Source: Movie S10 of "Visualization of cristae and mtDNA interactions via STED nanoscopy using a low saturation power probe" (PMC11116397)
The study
The authors make a photostable dye for the mitochondrial inner membrane, HBmito Crimson, and use it for long live-cell STED imaging of cristae together with mitochondrial DNA (mtDNA).

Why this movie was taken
It belongs to the part on apoptosis, where mitochondria are followed over prolonged time-lapse imaging. No apoptosis-inducing drug is stated for this movie; drug-treated cells are reported separately. The cells are probably COS7, the line named for the other imaging, but this is not stated here. Single panel, two colours. Magenta: HBmito Crimson, inner membrane including cristae, imaged by STED (deconvolved). Green: SYBR Gold, a nucleic acid stain used to mark mtDNA, imaged by confocal and so less sharp. The printed clock runs from 00:20:35 to 01:29:54, most likely h:min:s; the frame interval is not given. Scale bar 1 µm.

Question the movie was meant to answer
What happens to the shape and arrangement of the inner membrane and to the position of mtDNA over this period, and how do the two relate?

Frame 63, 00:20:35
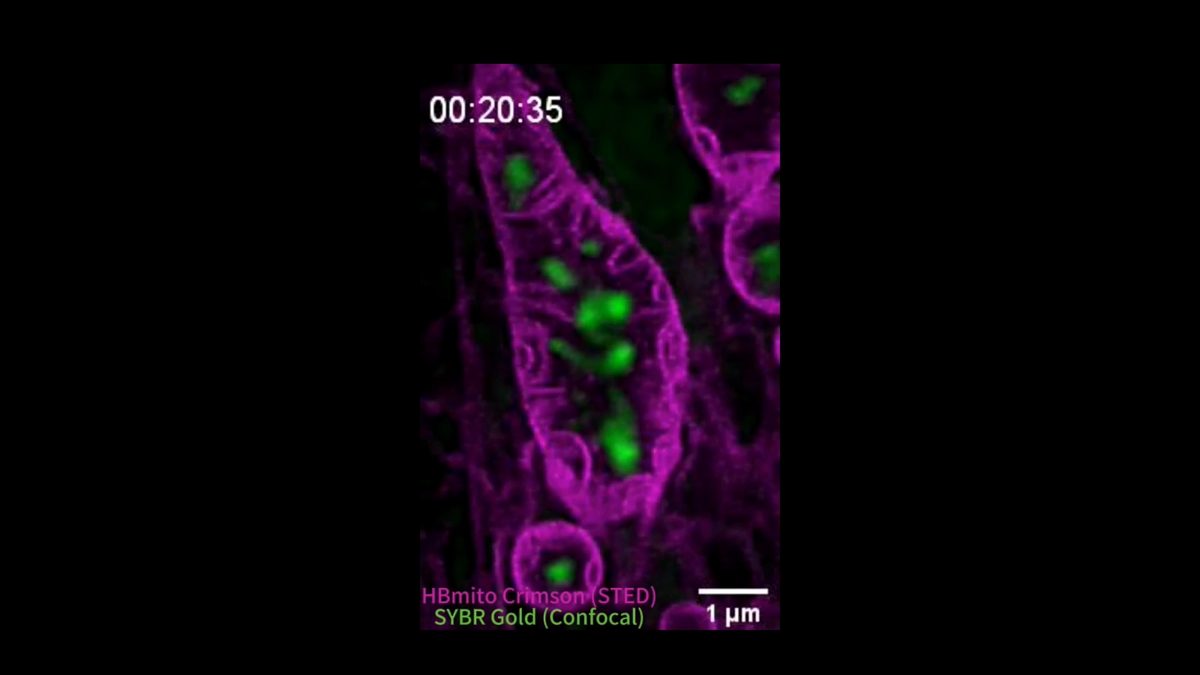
The inner membrane of a mitochondrion encloses the matrix and folds into cristae, which carry the respiratory chain and ATP synthase. Each mtDNA is packed with proteins into a nucleoid in the matrix. In a healthy tubule, usually well under a micrometre wide, closely stacked cristae cross the matrix and nucleoids sit in gaps between them, so the membrane helps keep mtDNA spaced out. The experiment asks what happens to that arrangement as the organelle changes shape.

This mitochondrion is already far from that state: its matrix has swollen to roughly 2.4 µm at the widest point. HBmito Crimson shows a few transverse cristae surviving toward the narrower end and short ones projecting from the sides, while others form loops or rings against the boundary membrane, leaving the centre largely crista-free. SYBR Gold-stained mtDNA occupies that cleared space as large, uneven clumps, one with a curved tail, probably several nucleoids clustered together, though confocal blur could merge close neighbours. Neighbouring mitochondria are rounded with mtDNA inside, so the swelling is not confined to one organelle. The crista loss probably removed barriers between nucleoids, but its onset precedes this frame. With no drug stated, light or dye stress is as plausible a cause as apoptosis.

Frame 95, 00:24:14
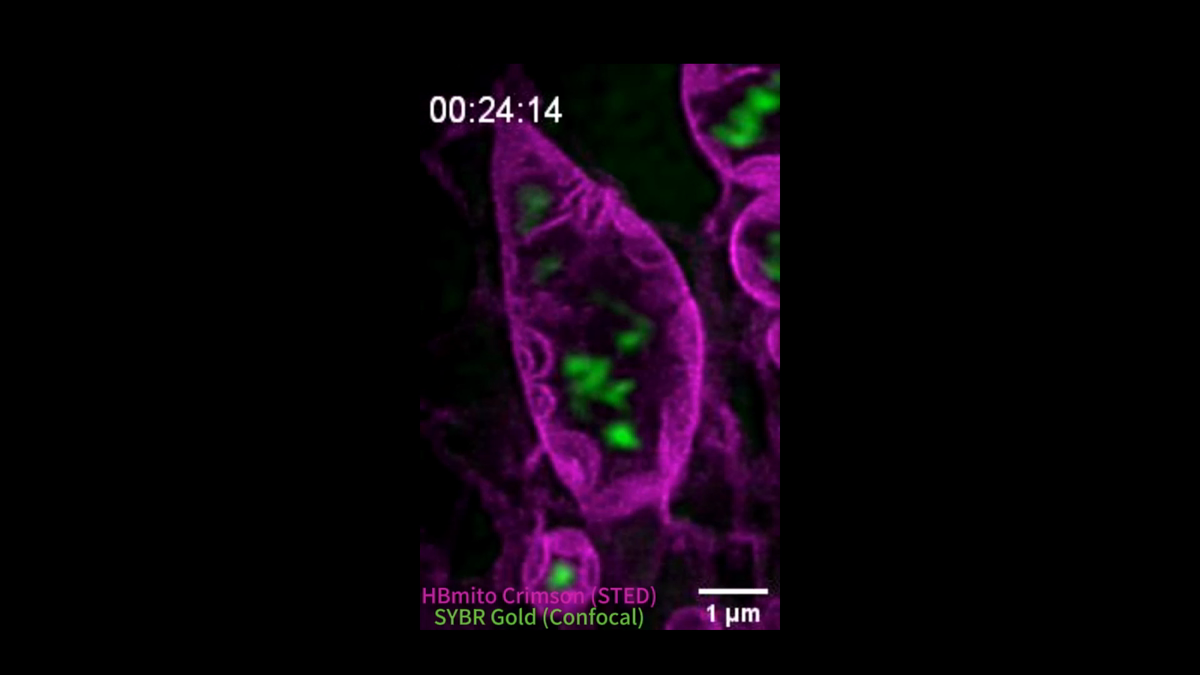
The mitochondrion is still swelling, and mtDNA is moving freely through the space its lost crossing cristae have left. For about three minutes the matrix clusters kept changing outline, separating into smaller spots and regrouping, while cristae still projected from the left flank. In that flank, a pair of short transverse cristae gave way to a small ring, perhaps by their membranes bending and joining. The widening was gradual, from about 2.4 µm at the start to 2.6 µm by 23:01 and 2.7 µm now, as expected if water enters the matrix steadily and stretches the boundary membrane.

The nucleoid in the narrow end, behind a surviving crista, stayed there but dimmed by about a third before 22:50, which fits cristae acting as partitions. At 24:14 the mid-flank cristae blurred and most mtDNA appeared in the lower half. The whole field jumped by about 0.2 µm in that same frame, and the neighbouring mitochondria changed appearance with it, so a shift of the imaged plane may account for both and they are weak evidence for sudden crista loss.

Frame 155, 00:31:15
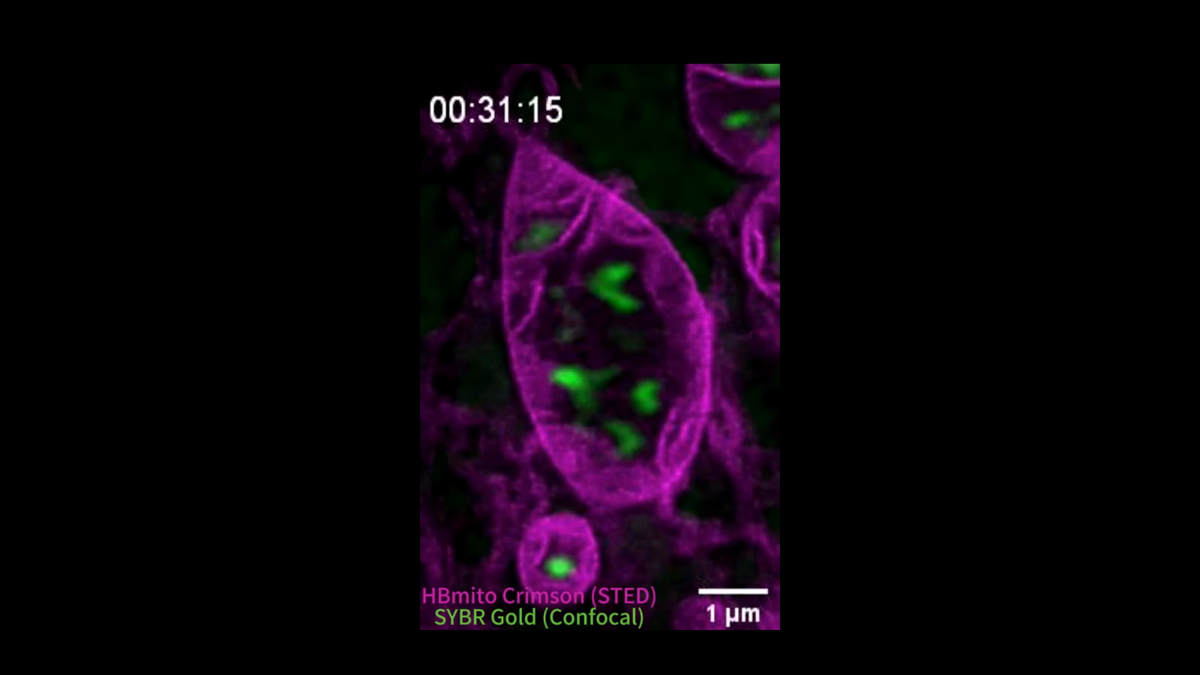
The mtDNA keeps mixing through the crista-free matrix, while the narrow end remains a separate compartment. The crowding into the lower half did not last: by 24:28 clumps again ran along the whole cavity. They then spread, merged into a nearly continuous column around 30:02, and separated into about four by 31:15, one now just below the crista-bearing end. This shuffling without a fixed direction fits loose nucleoid clusters drifting in a diluted matrix, though individual clumps cannot be followed and some may move in and out of focus.

By contrast, the dim nucleoid in the narrow end stayed put behind a crista that became a longer, arched partition, strengthening the barrier idea. On the left flank the rings were lost, short transverse cristae were visible around 26:10 to 26:53, and a loop later opened into a long oblique membrane, so inner membrane remains there and is being remodelled. The organelle is also slightly shorter and wider, about 3 µm, consistent with slow continued swelling.

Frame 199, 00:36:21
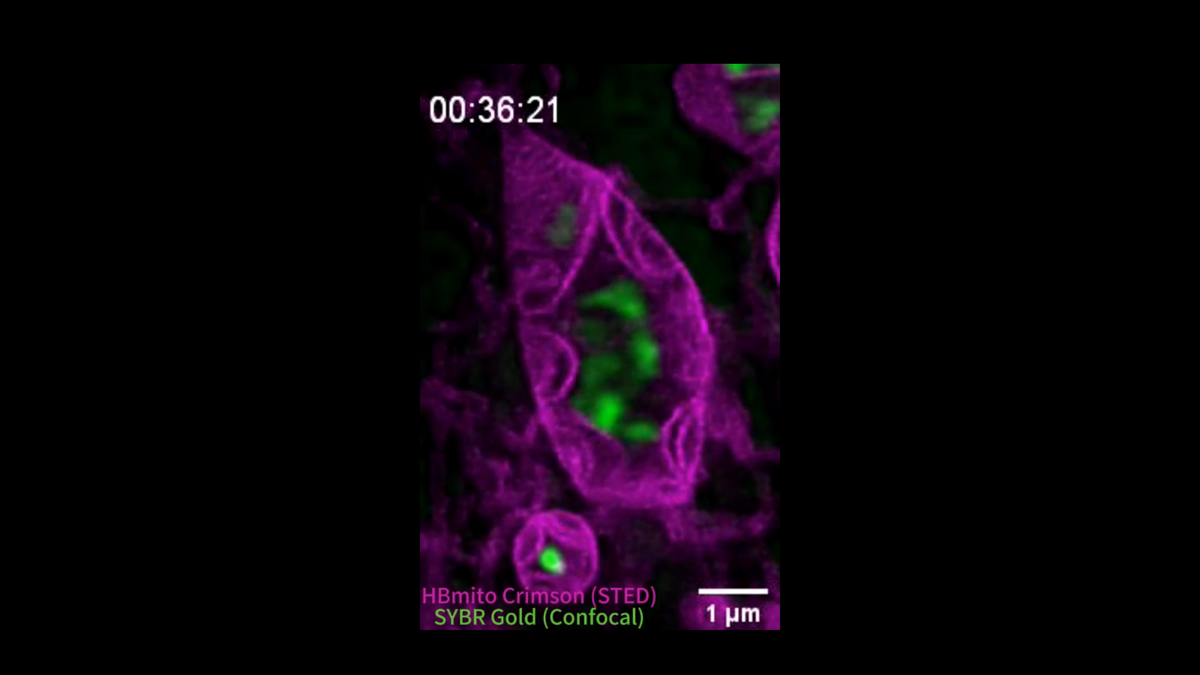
The remaining inner membrane is reorganizing into curved partitions along the flanks, which fence the mtDNA into a central pocket. The arched crista at the narrow end became continuous with the left-flank membrane by about 33:41, forming a long oblique wall. Across from it, a membrane separated from the right flank by 34:39 and now bounds a lens-shaped compartment. A small arc on the left flank, visible by 35:22, grew into a dome within a minute. These could be crista sheets bowing inward or ballooning crista lumens; one optical plane cannot separate the two.

The central clumps kept joining and splitting, from four to a loose chain to today's crowded patchwork, without entering the flank compartments. The dim nucleoid stayed behind its wall, so the membranes probably act as barriers even as they move. The organelle narrowed slightly, from about 3.0 to 2.7–2.8 µm, and its outline became more angular where partitions meet the boundary, so the continued swelling I suggested earlier has stopped and may be starting to reverse in this plane.

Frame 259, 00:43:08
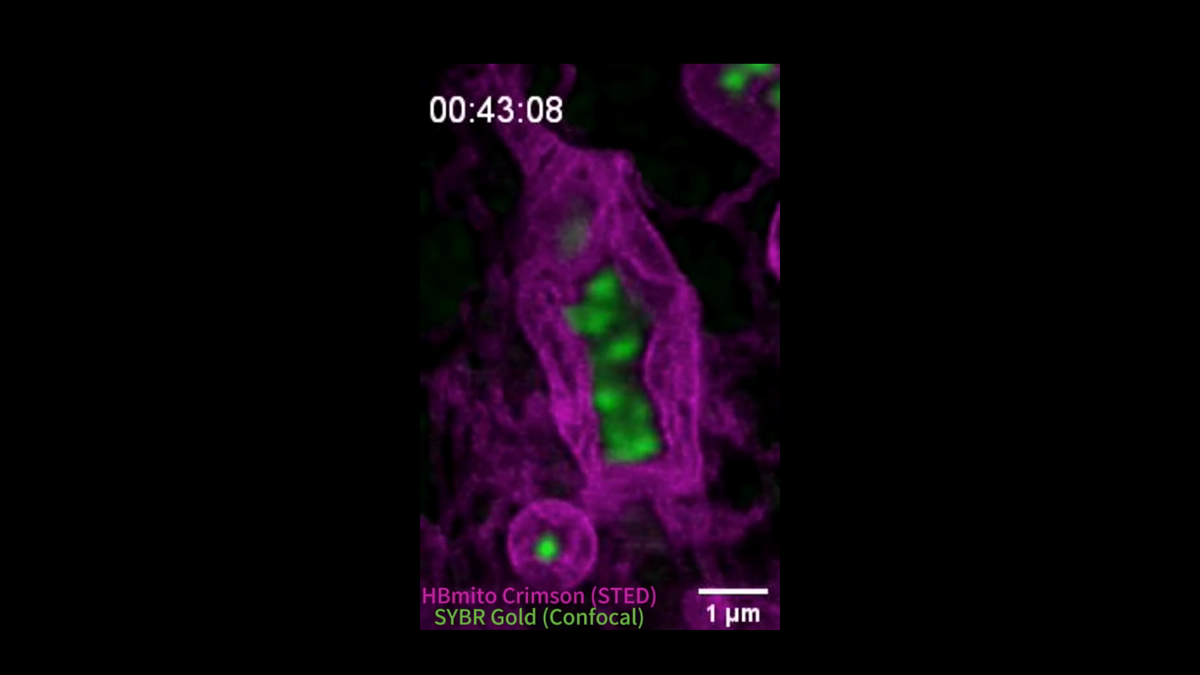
The inner membrane is closing in around the matrix, squeezing the mtDNA pocket into a narrow channel. The domes on the left flank flattened and joined into a long, layered band by 38:31. By 39:44 membrane on the right flank bulged inward opposite it, and a layered floor sealed the lower end. The mtDNA changed from scattered clumps to a lumpy column about 1 µm wide and 2.8 µm long, whose edges follow these walls. Its bright spots still shift, so mtDNA remains mobile but confined, rather than fused into one mass.

The mid-body narrowed from about 2.8 to 2.2 µm, mostly before 39:44, so the swelling has partly reversed in this plane. The matrix may be losing water, or flank compartments may be expanding at its expense; tilt or a focal change could contribute. The dim nucleoid remains separate, although its wall is now less distinct. The small round neighbour keeps one compact nucleoid while its inner folds fade, so this narrowing is not shared by every mitochondrion.

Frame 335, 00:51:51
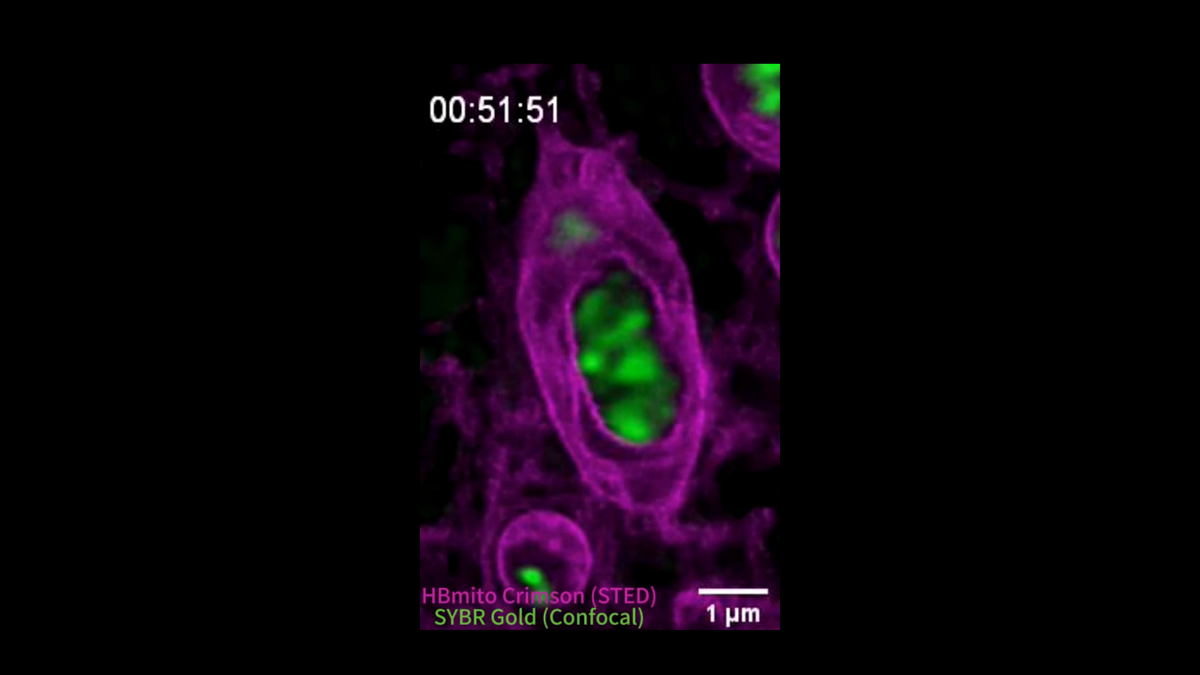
The inner membrane has joined the separate flank walls and floor into a nearly continuous oval shell around the main mtDNA pocket. Stacked sheets sealed the lower end by 44:35, then curved up into the right wall by about 47:29. By 48:57 that wall's inward bulge had flattened, and by 51:51 a smooth inner boundary could be traced around almost the whole pocket. The squeezing I described therefore did not continue: the pocket widened from about 1 to 1.4 µm, while the organelle's width changed little.

The shell thickened at the lower end and shows parallel layers in places, resembling the onion-like cristae seen in other work when crista-shaping proteins fail. Crista sheets probably fused or aligned here, and tension smoothed the pocket, though one plane cannot show whether it is sealed.

The mtDNA fills this oval as shifting clumps, and the dim nucleoid remains outside it. In the small neighbour, a membrane loop appeared briefly while its nucleoid moved from the centre to the edge.

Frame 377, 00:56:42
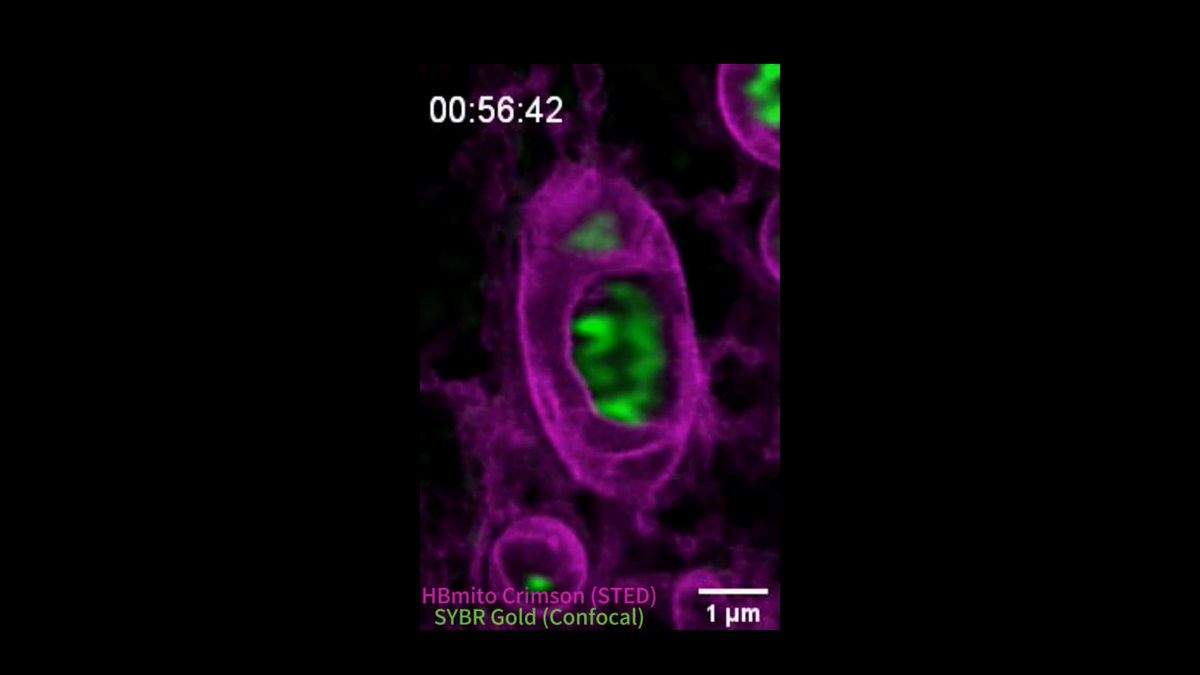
The mitochondrion is rounding up while its inner-membrane shell loses layers. Its narrow end drew in to a blunt dome, shortening the organelle from about 5.4 to 4.9 µm with little change in width, and the main pocket shortened from about 2.7 to 2.2 µm. The narrow end has probably lost an outside pull, letting membrane tension round it, though tilt could also shorten it.

The shell rearranged first at the lower end, where an oblique septum separated from the pocket floor by 54:31 and now arcs freely below it. A slender compartment on the left flank vanished after 55:00, leaving a wide, smooth gap, perhaps because its membranes fused. This simplification weakens the onion-like comparison I made earlier.

The mtDNA clumps keep rearranging, at times into slanted streaks, but their outer edge follows the pocket wall as it tapers and rounds. The dim nucleoid remains beyond the pocket's roof, which briefly flattened near 55:44, so the two mtDNA populations still do not visibly mix.

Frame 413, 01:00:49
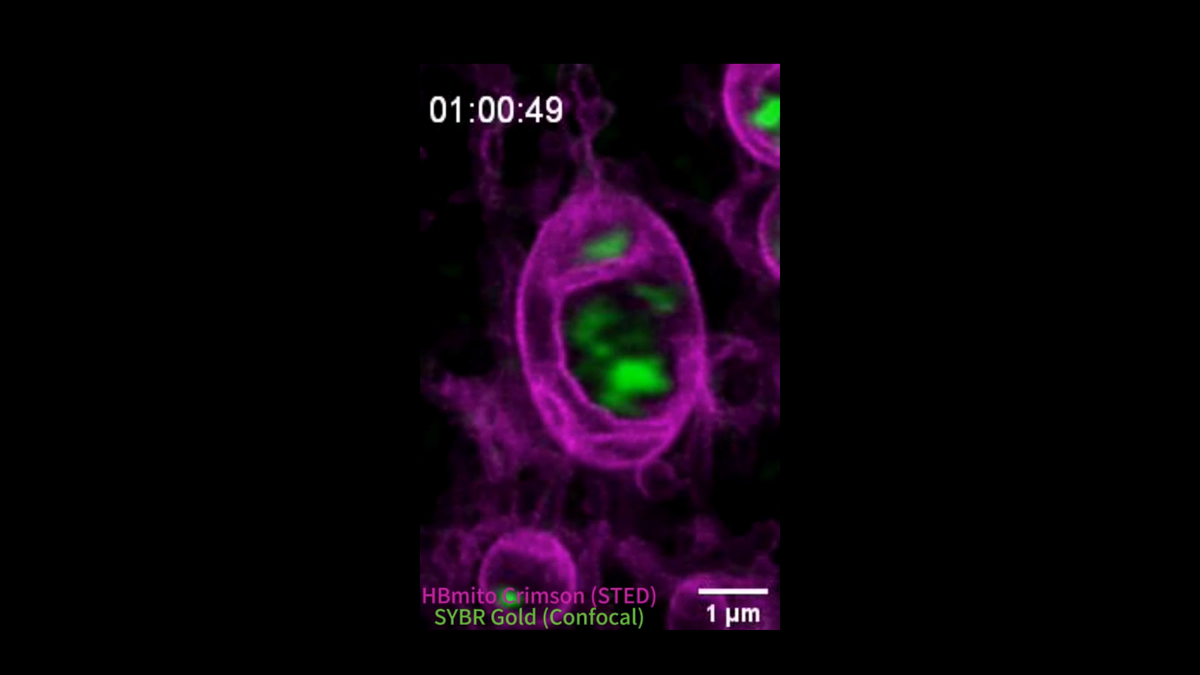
The mitochondrion keeps rounding up, and its main mtDNA pocket is rounding with it. Both ends drew in steadily, shortening the organelle from about 4.8 to 4.0 µm while it widened slightly to about 2.7 µm. Its volume need not have changed much, so membrane tension reshaping a relaxed body explains this better than renewed swelling, though tilt could contribute. A thin strand still meets the narrow tip, so any outside pull I suggested was lost may only have weakened.

Inside, the pocket widened from about 1.4 to 1.8 µm. A slender compartment reappeared low on the left flank, the free septum now lies close beneath a flattened floor, and the roof sharpened into an oblique double membrane. The simplification I described was therefore partly reversible, or the layers had left the focal plane.

The mtDNA filled the pocket until about 59:22, then thinned into a bright lower clump and fainter patches, probably by regrouping or leaving focus rather than being lost. The separate nucleoid stretched alongside the roof without visibly crossing it.

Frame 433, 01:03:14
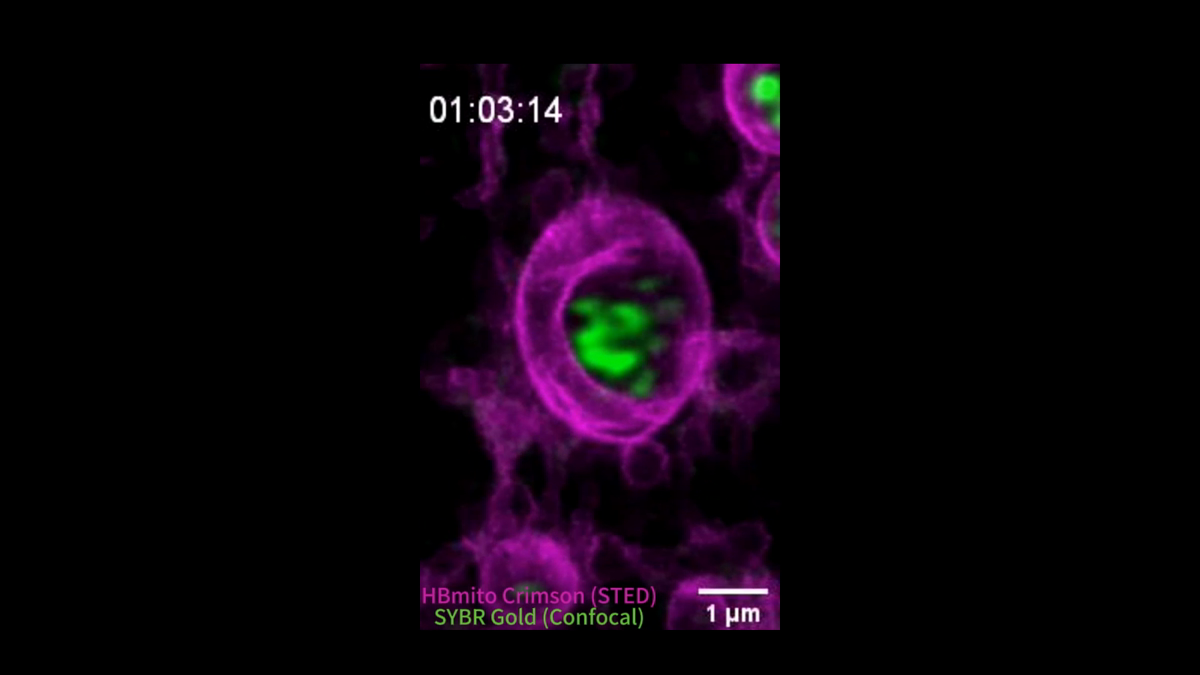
The mitochondrion keeps rounding up, and the separate mtDNA compartment beyond the pocket's roof has lost its visible nucleoid. That nucleoid was stretched along the roof at 01:01:18, compact at 01:01:47, faint at 01:02:02 and undetectable from 01:02:16. Over the same minute the double-membrane roof became a curved flap whose far end stops short of the right wall, and by 01:02:45 mtDNA in the main pocket extended up toward that side. The partition may have opened and let the nucleoid join the others, but no crossing is visible. Leaving focus is at least as likely: diffuse membrane now fills the cap, as if seen partly face-on, and over the same interval the small round neighbour lost its dark lumen and most of its nucleoid signal, becoming a similar diffuse patch.

The organelle shortened from about 4.0 to 3.6 µm and widened only slightly, to about 2.8 µm, so tension probably still dominates. The flat floor and the septum below it bent into nested curved layers following the rounder boundary. The pocket's mtDNA broke into many small spots at 01:02:45, then regrouped within half a minute, so it remains loosely clustered and mobile.

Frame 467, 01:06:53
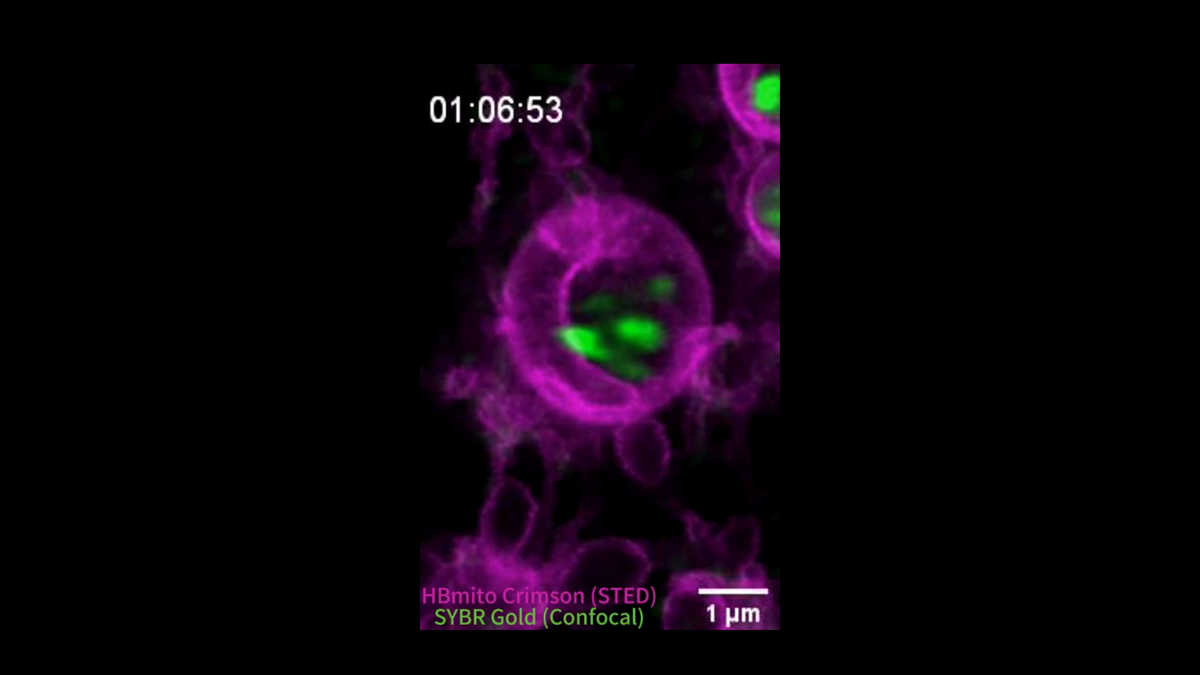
The mitochondrion is now almost spherical. It shortened from about 3.6 to 3.3 µm and widened from about 2.9 to 3.05 µm, as expected if tension is rounding a body of fairly constant volume. Inside, the floor layers and septum drew together by about 01:04:56 into a thick band against the lower boundary. A narrow DNA-free compartment, now with a rounded end, remains between that band and the pocket. The roof flap retracted into a short, steep wall below the diffuse membrane cap, so the pocket looks more open toward the right side.

The mtDNA gathered against the left wall until about 01:05:11, spread into dim patches by about 01:06, then regrouped into two bright clumps with fainter ones nearby. The pocket wall still limits this mixing, although focus may affect brightness.

Outside, faint DNA-free rings are enlarging; the one touching the organelle's lower boundary grew from about 0.7 to 0.9 µm long. Others lie along the faint strands around the mitochondrion, which would suit swelling ER or vacuoles that take up some dye. Inner membrane herniated from a mitochondrion is the main alternative: in another movie of the same study (Movie S9), mtDNA moves from a mitochondrion into a similar thin-walled, initially DNA-free vesicle pressed against it.

